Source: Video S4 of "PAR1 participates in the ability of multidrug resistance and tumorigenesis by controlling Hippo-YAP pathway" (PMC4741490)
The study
The authors stimulate the receptor PAR1 in gastric cancer cell lines with the agonist peptide TFLLR-NH2, with or without the Rho inhibitor C3 or YAP1 siRNA, and examine cell behaviour and signalling.

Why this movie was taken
It belongs to the cell migration set and shows MKN74 cells, which express PAR1 endogenously, treated with TFLLR-NH2 alone. Companion movies show C3 pretreatment or YAP1 knockdown. In the scratch assay, a cell layer at 80-90% confluence is scratched with a 200 µl pipette tip and re-fed with TFLLR-NH2. Single panel, greyscale transmitted light, apparently phase contrast, with no fluorescent marker. The red arrows were added by the authors and are not a signal. Frame interval, duration and scale are not given.

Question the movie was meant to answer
How do the cells bordering the cell-free area behave over time under TFLLR-NH2?

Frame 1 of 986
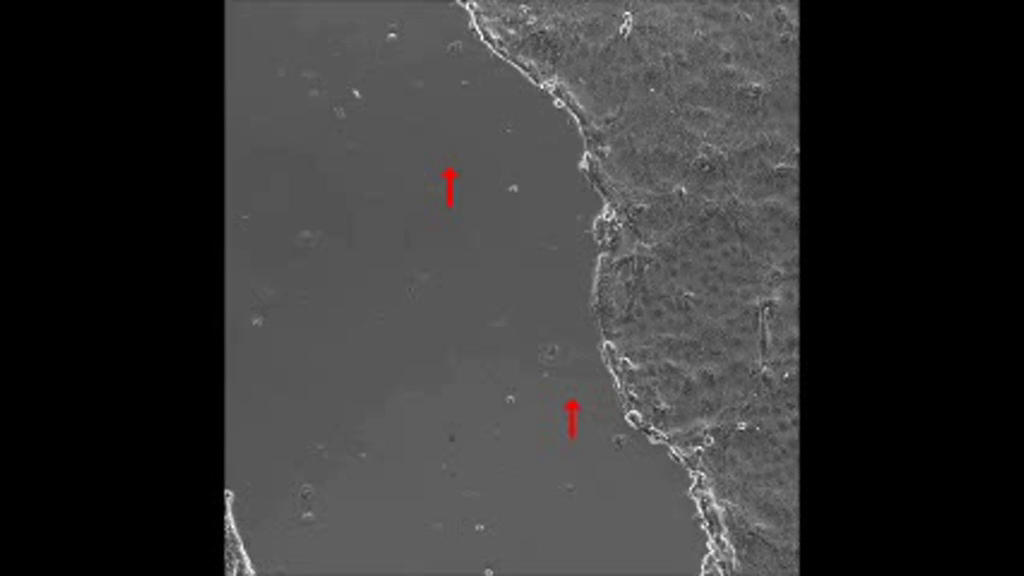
This is a sheet of MKN74 gastric cancer cells facing a wound, and its border cells have not yet visibly begun to move. MKN74 cells are known as an epithelial-type line that grows in cohesive islands, and here they form a continuous layer in which single outlines are hard to trace, as expected of flat, tightly joined cells. Losing neighbours on one side normally frees border cells to extend Rac- and Arp2/3-driven lamellipodia, grip the substrate and pull followers along through cell-cell junctions.

TFLLR-NH2 mimics the tethered ligand that proteases unmask on PAR1. In other cells, PAR1 acts through G12/13 to activate RhoA, which drives actomyosin contraction and restrains LATS kinases, letting YAP enter the nucleus. The experiment asks how border cells behave under that input; phase contrast shows movement and shape, not Rho or YAP activity.

At present the margin is abrupt, phase-bright and ragged, with rounded or folded cells along it and no broad, thin lamellipodia facing the gap. This suggests a freshly scraped edge, thickened by retracted or damaged cells. The gap holds only scattered debris or loose cells, and a corner of what is probably the opposite margin is visible, so closure could come from both sides.

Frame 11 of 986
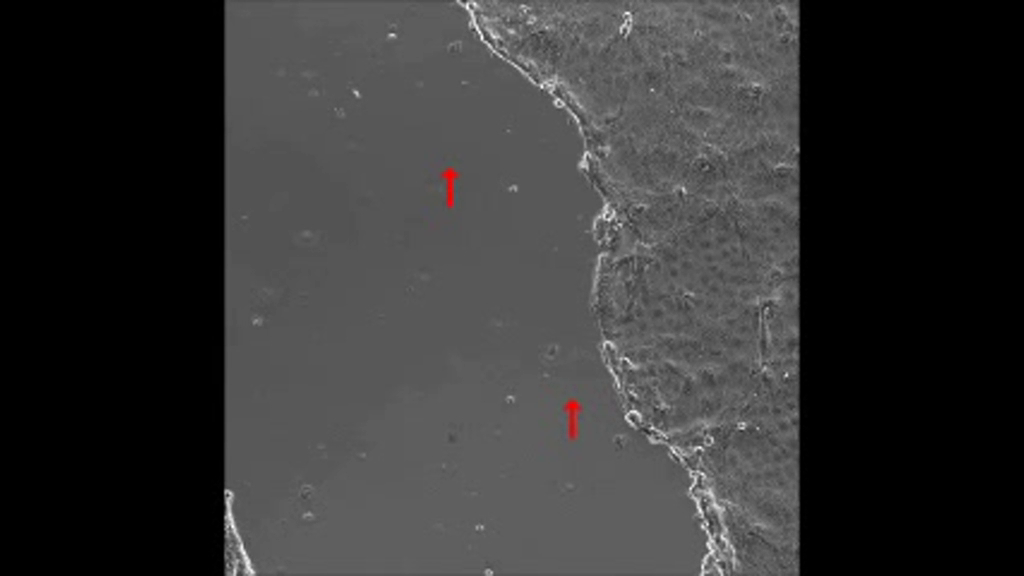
The system offers nothing new yet: the movie is still holding its first image, so border cells, rounded cells and the sheet behind look identical because no later moment has been shown. This stillness is not a lag in the cells, a lack of recoil, or a sign that they ignore TFLLR-NH2.

The held image does serve as the baseline. The margin is still thick and phase-bright, no lamellipodium faces the gap, and the evenly spaced dark spots within the sheet are probably nuclei, which would fit a closely packed, intact epithelial layer. In other cells, PAR1 can activate RhoA within minutes, whereas polarisation and spreading of border cells and any YAP-dependent transcription usually take from tens of minutes to hours. The movie does not say how long after scratching and adding agonist this image was taken, so early signalling could already be under way.

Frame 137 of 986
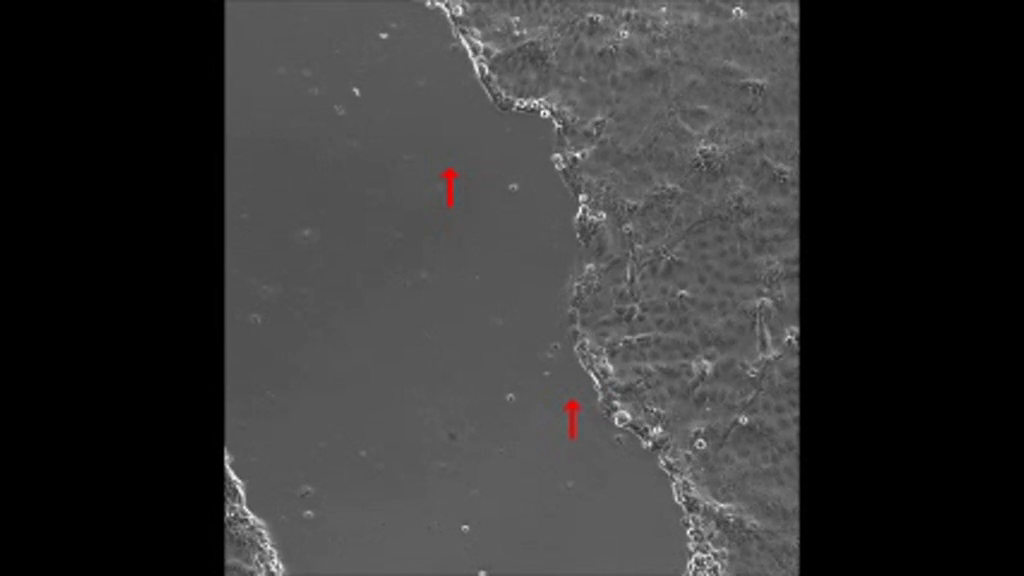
The border cells are closing the wound, and they do so at a steady pace. Both margins advance from the first new image onward, with no visible lag or later speed-up, while debris in the gap holds its place, so this is real migration rather than stage drift. The opposite edge confirms that closure is two-sided.

The cells stay joined as they go: no single cell breaks away, which suggests that junctions hold. The front is uneven, however. Near the upper margin a group pushes out as a blunt bulge, and midway along the edge the phase-bright rim breaks up behind a thin, faint front, probably border cells flattening into Rac-driven lamellipodia. Rounded cells and remnants are carried along on the advancing edge.

Features just behind the front move forward several times farther than folds and clumps deeper in the sheet, so border cells are probably spreading and stretching the nearby rows before the interior follows. An immediate, constant advance gives no sign of a response building up with YAP-dependent transcription. It would suit cells already polarised after the scratch, or fast agonist signalling, but scratched epithelia also advance without agonist, so this movie alone cannot credit TFLLR-NH2.

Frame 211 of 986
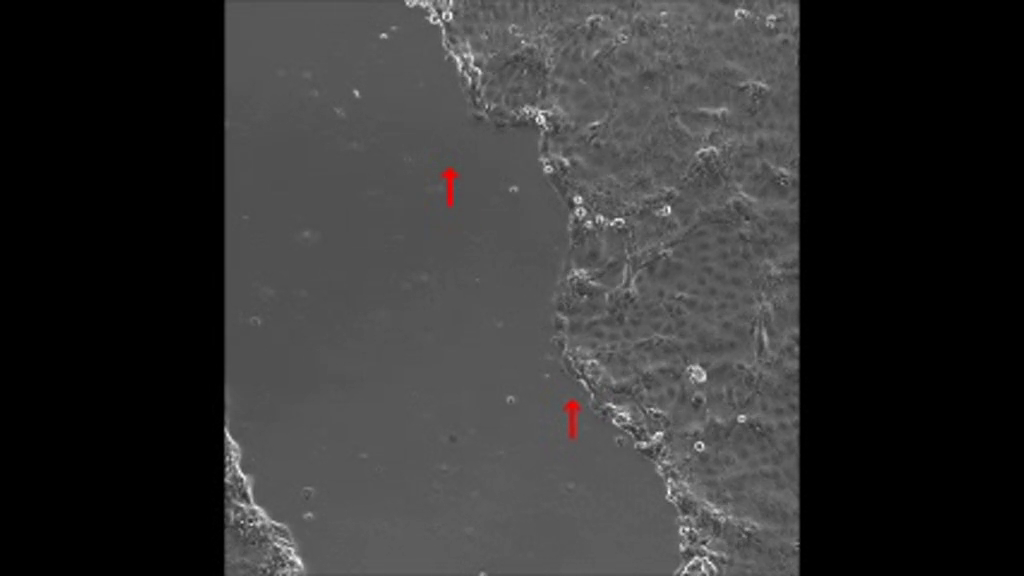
Both sheets keep closing the wound at a fairly steady pace. The border cells also change shape: on the upper bulge and midway along the edge, the smooth, phase-bright rim breaks into a rougher border with a thinner, darker front. Cells thickened by the scratch are probably flattening and gripping the substrate. Single lamellipodia remain unresolved.

The cells still advance as a joined sheet, with none escaping. Folds and clumps deep in the layer hardly move, while the rows next to the front do, so the first rows are probably stretching or unfolding to cover the new ground; new cells could also contribute.

Within the sheet, a slightly raised cell becomes bright and rounded from one image to the next, then turns irregular and lobed but stays in place. Blebbing death or extrusion seems likelier than mitosis, since no daughters appear. More small, rounded bodies line a fold behind the margin, perhaps extruded cells or fragments. The layer stays closed around them, so closure continues despite local cell loss. Nothing here separates TFLLR-NH2's effect from ordinary wound closure.

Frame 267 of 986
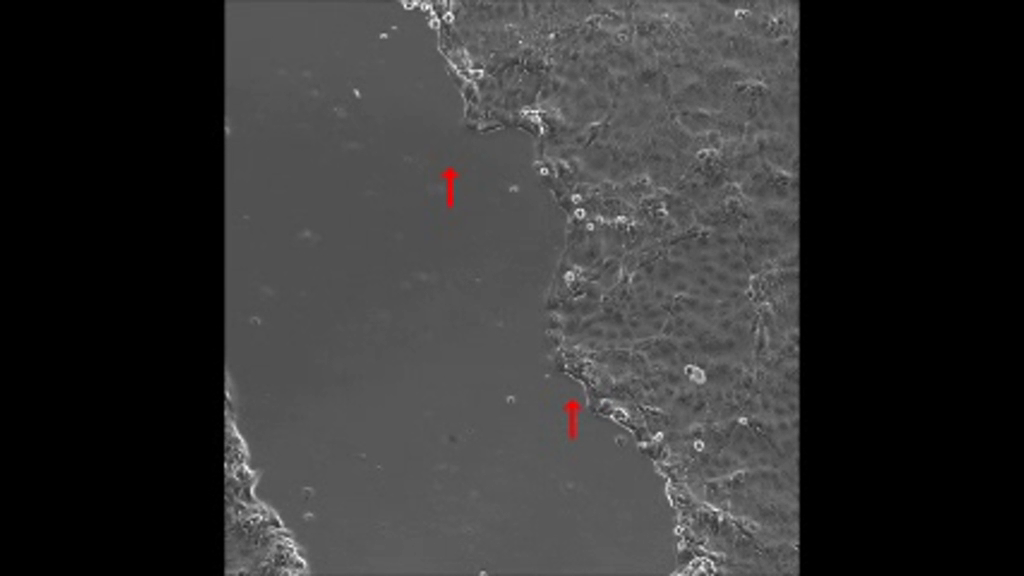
Closure continues on both sides, but the border is becoming scalloped rather than advancing evenly. The upper bulge and the middle of the main margin gain a little ground, while the lower stretch barely moves. On the opposite margin, cells on either side of a lagging segment push forward, so a small dent deepens into a smooth, phase-bright arc; a shallower arc forms near the lower arrow. In other epithelia, such concave segments often carry a contractile actomyosin cable strung between better-gripping protrusions. PAR1-RhoA signalling could favour this, but the cable is a guess, and slow or damaged cells would also leave a dent.

A strut-like fold just behind the middle of the margin fades as the border advances, so the nearby rows are probably being pulled flatter. A cell in the clump at the edge rounds up and stays attached. The rounded cell deeper in the sheet now looks two-lobed but remains in place, so late division can no longer be set aside, although blebbing remains possible.

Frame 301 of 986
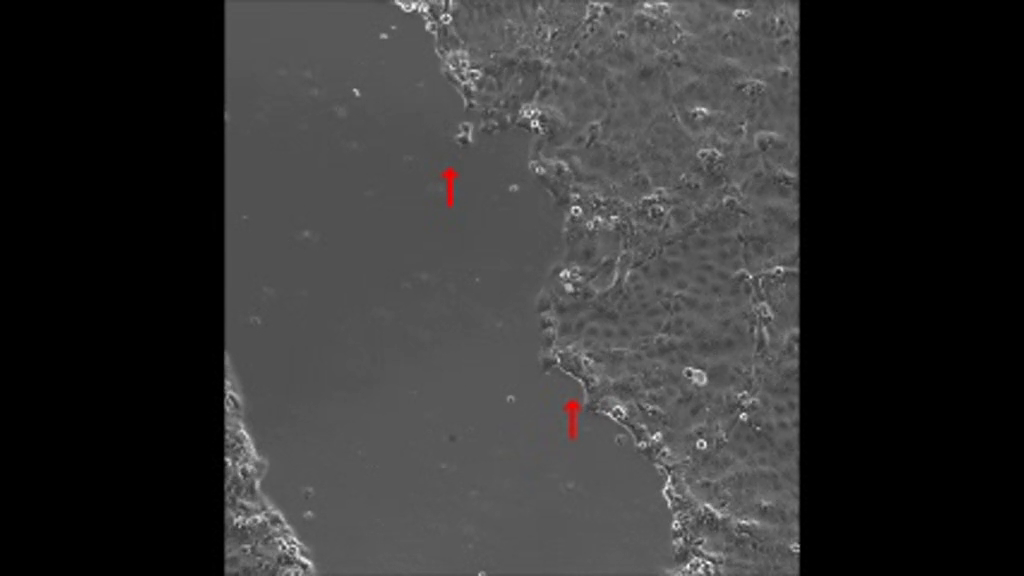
The sheet loses cohesion at its most exposed point. At the tip of the upper bulge, beside the arrow, a cell or small clump rounds up and becomes separated from the margin, the first apparent break in an otherwise joined front. The clump hardly moves while the border behind it draws back, so junctions probably gave way under tension rather than a leader cell crawling off. PAR1-RhoA contractility could add to that pull, but weak adhesion or death of scratch-damaged cells would look similar, and a thin tether could remain unseen.

Elsewhere closure continues: the middle of the margin and the opposite edge gain a little ground, while the concave arc at the lower arrow stays nearly fixed. Behind the middle front, a curved fold sharpens, suggesting uneven pulling within the sheet.

More rounded clumps appear in the interior, possibly from extrusion or cell death. The two-lobed cell still has not respread, which weakens the case for normal division.

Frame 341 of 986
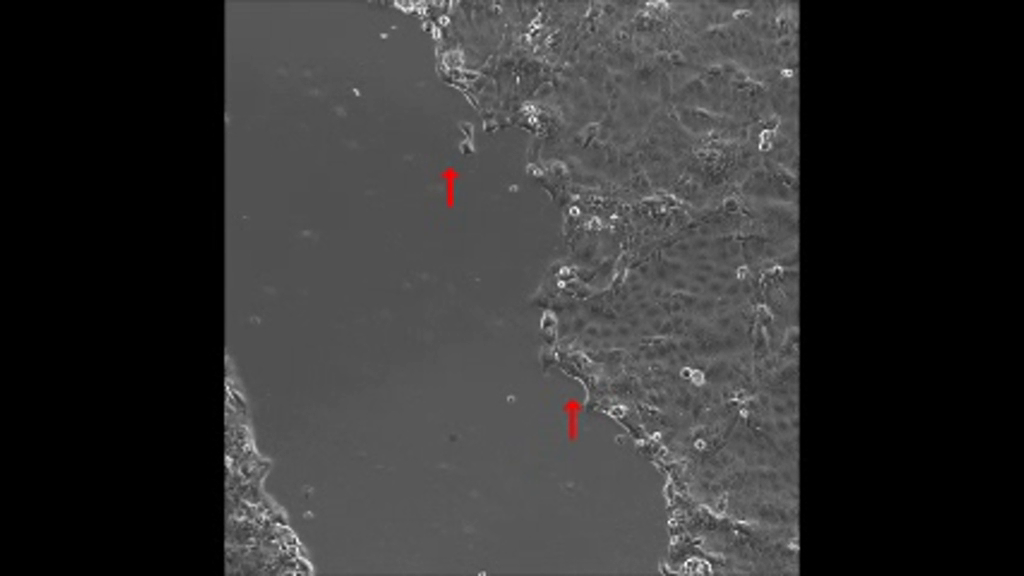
The sheet keeps closing at close to its recent pace while its front is pulled into more uneven shapes. Border cells midway along the margin push out a small, thin point, and the lowest stretch also creeps forward. Between the better-gripping segments, the arc at the lower arrow becomes smoother and more deeply curved. That fits a line under tension, possibly an actomyosin cable that PAR1-RhoA signalling could strengthen, though the cable itself remains unseen.

At the upper arrow, the separated clump stretches into an hourglass but neither crawls away nor rejoins the sheet. The border cells behind it become drawn out into strands, consistent with continued pulling.

In the interior, several raised, phase-bright clumps flatten into grainy patches, probably piled cells spreading or collapsing. Another cell goes from a crescent to a bright, two-lobed body; division, blebbing and extrusion all remain possible. Only two new images fall in this stretch, so the order of these changes cannot be resolved finely.

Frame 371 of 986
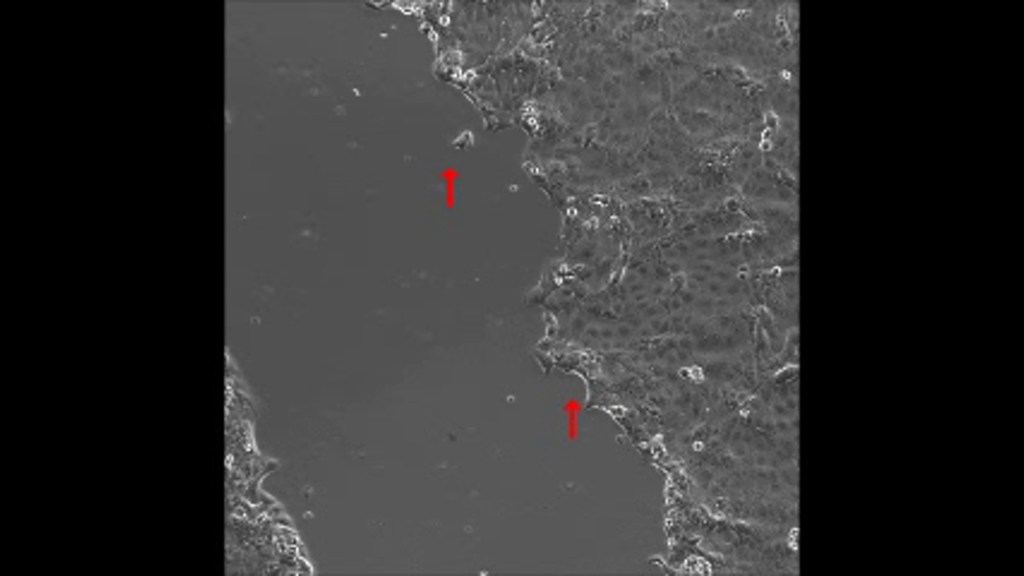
The sheet still advances, though more slowly than at first, with progress concentrated at a few pointed fronts. Border cells at the middle point and just above the lower arrow extend slightly, and the arc between the lower tip and its neighbours deepens. On the opposite margin, cells beside the dent draw out into a hooked tip. Matching arcs on both edges fit strong grip at the points and tension between them, though a lagging segment would look similar and RhoA-driven contraction remains a guess.

One border cell between the two fronts contracts from an oval to a compact, bright body, then loses its roundness and flattens irregularly while staying at the edge. Contraction and respreading seems likely; no daughters are resolved, so division is unproven.

The separated clump at the upper arrow shortens from an hourglass into a compact wedge without rejoining, so its cells can still contract or are collapsing. Deeper in the sheet, new bright ridges appear, probably cells lifting or buckling under uneven forces, while the two-lobed body persists.

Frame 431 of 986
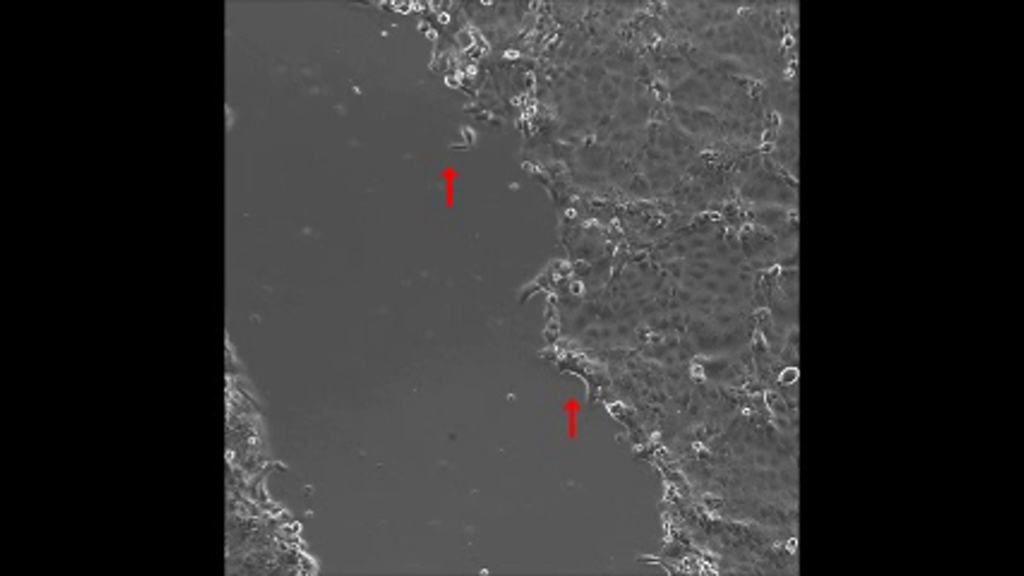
The border cells now pull, thin and round up more than they close the wound. The middle point narrows into a slender, curved process while the tissue beside it withdraws, and the hook on the opposite margin also thins. Both look like cells still gripping at their tips as the sheet tugs from behind. The tip above the lower arrow retracts, so its arc becomes shorter: that front was not a lasting foothold. Only the upper part of the opposite edge clearly gains ground.

At the upper arrow, the separated clump becomes compact, then abruptly resolves into two elongated bodies. Two cells parting or a division are both possible. The bulge behind it loses its continuous rim as several cells round up, probably because adhesion is failing; PAR1-RhoA contraction could contribute, but this remains unproven.

Behind the middle point, an angular cell rounds quickly, which could be mitotic entry or detachment. The curved fold breaks into strands running inward, suggesting redirected tension. The two-lobed body becomes a single rough one, further weakening the case for division.

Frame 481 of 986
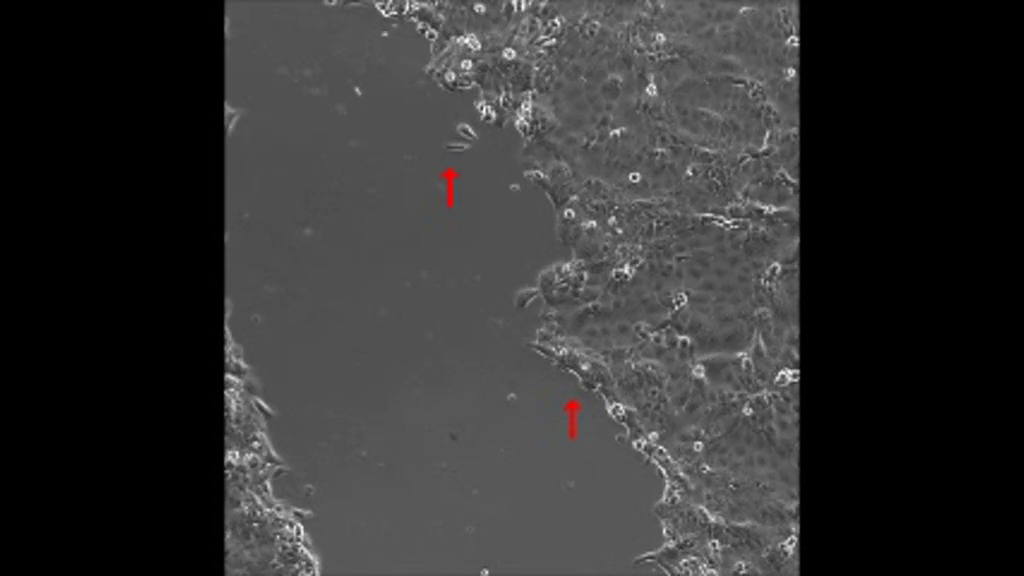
The sheet loses its middle foothold. The slender process gives way to a fan-shaped cell held by only a narrow neck, while the tissue behind rounds into a compact mound. The border cell probably still grips its substrate as contraction pulls its followers back; PAR1-RhoA activity could add to this, but force is not visible here. The angled strand behind the mound fades and a ridge farther inward straightens, consistent with redistributed tension.

The arc at the lower arrow flattens into a nearly straight edge while the tip above it lengthens again, so that retraction was temporary. The lowest stretch lengthens a broad-based spike. The opposite sheet now advances more than the main one: spindle-shaped cells line the upper part of its edge, and farther up a second, pointed front of what is probably the same sheet pushes into view across the gap.

At the upper arrow, the two bodies separate into spindles but stay put, so detachment has not yet meant dispersal. The rounded cell behind the middle point loses its compact form without clear daughters. Deeper in, a large, smooth oval body collapses into smaller lobes, favouring death or blister rupture over normal division.

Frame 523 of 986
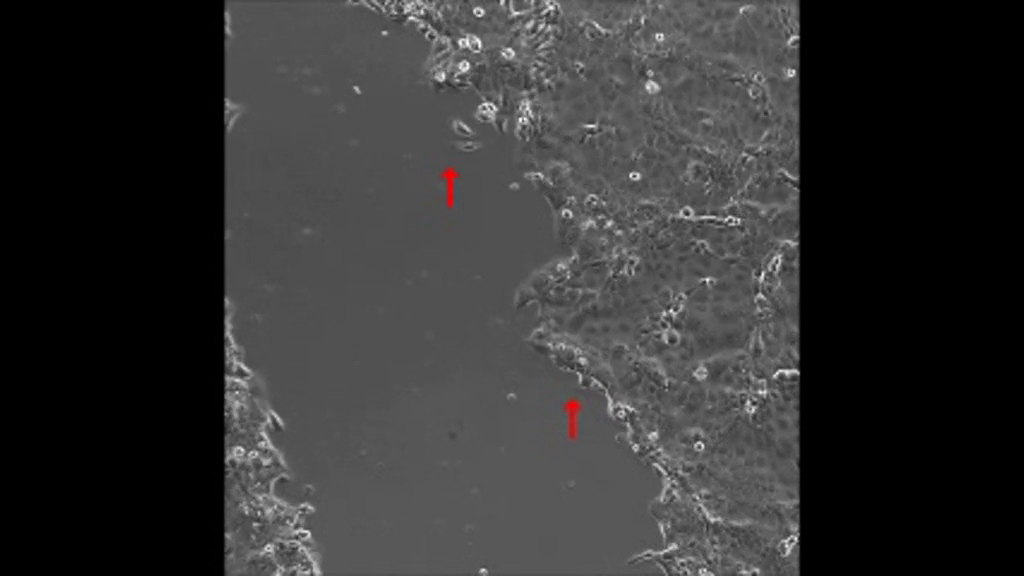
The sheet rebuilds its middle foothold. The compact mound spreads stepwise into a flatter, broader front, and its narrow neck widens until the fan-shaped cell rejoins the border; the earlier "loss" was therefore a temporary pull-back. Contraction followed by respreading would fit border cells that grip again as tension falls or as Rac-driven protrusion outweighs RhoA contractility, but neither activity is visible here.

Net closure remains small. The tip above the lower arrow blunts, the lowest spike lengthens slightly, and spindle-shaped cells on the opposite edge creep forward. At the upper arrow, the lower detached cell shifts back toward the sheet and shortens, so neither cell is crawling off into the gap. The bulge behind them looks looser, with more separate elongated cells, probably from weakened cohesion.

In the interior, rounded cells link into an oblique chain that then lengthens inward, while a nearby ridge straightens between compact bodies. Uneven tension probably aligns these raised cells, although crowding or buckling could also do so.

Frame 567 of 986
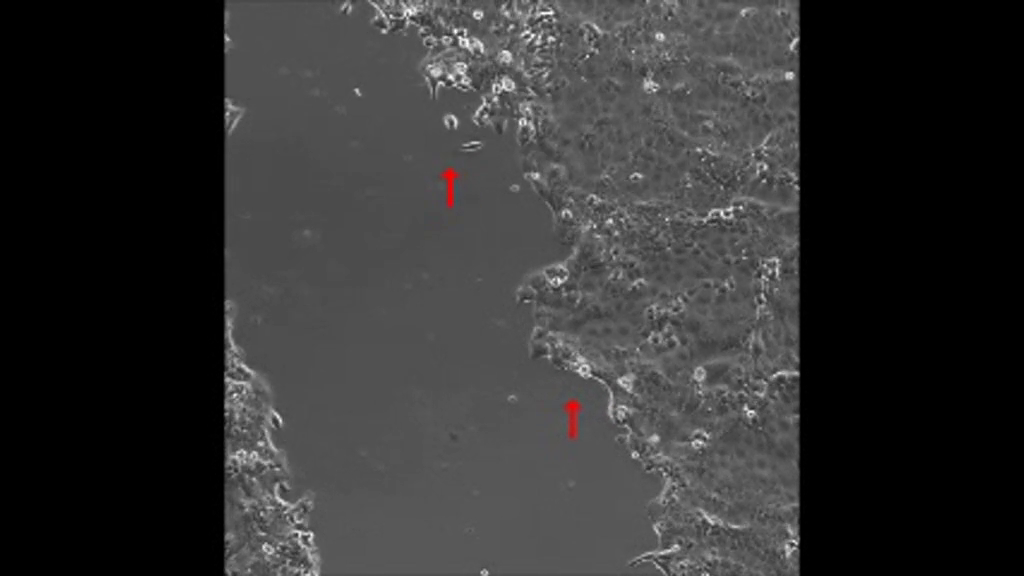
The border cells contract again, and the rebuilt middle foothold does not last as a flat front. Cells along its upper side gather into a rounded, phase-bright mass and its tip draws into a small knob, leaving a smooth concave edge beside it. Repeated spreading and pull-back suggests that adhesion and contractility alternate here. PAR1-RhoA signalling could feed the contraction, though scratched sheets can do this without agonist.

At the upper arrow, one detached cell changes quickly from a spindle to a compact round body slightly farther from the sheet, while its partner thins and tilts. Rounding could mean lost grip, mitosis or early death; neither cell migrates far. Cohesion in the bulge keeps weakening: one clump opens into strands, a spike points into the gap, and a small body sits apart beyond its receding far edge.

Above the lower arrow a border cell rounds up, and the neighbouring arc becomes smooth and bright again. In the interior, the straight ridge and the oblique chain break into beaded clusters, so their alignment was temporary. Net closure is slight at most.

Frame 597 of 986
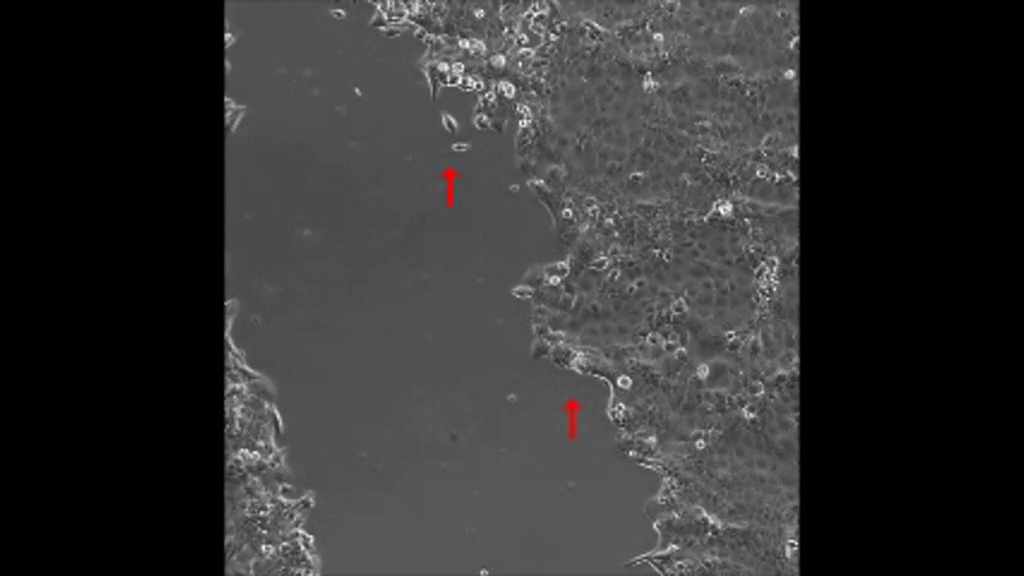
The detached cells at the upper arrow are alive and changing shape, although neither travels far. The one that had rounded up draws out into a spindle again without resolving into daughters, so temporary loss of grip now fits better than mitosis or early death. Its partner shortens and shifts a little away from the sheet. In the bulge behind them, strands and clumps give way to more distinct rounded cells, consistent with further loosening of junctions and adhesion; high RhoA contractility could do this, but so could scratch damage.

At the middle foothold, the knob at the tip becomes a lens-shaped cell pointing into the gap, while the rounded mass behind it opens into smaller bodies. The rounded border cell above the lower arrow flattens as another, just behind the arc, rounds up, so rounding is often reversible here.

In the interior, the paired cells on a ridge contract into one bright, lobed body; blebbing or extrusion is possible. The opposite margin gains slightly at its upper end, but net closure remains small.

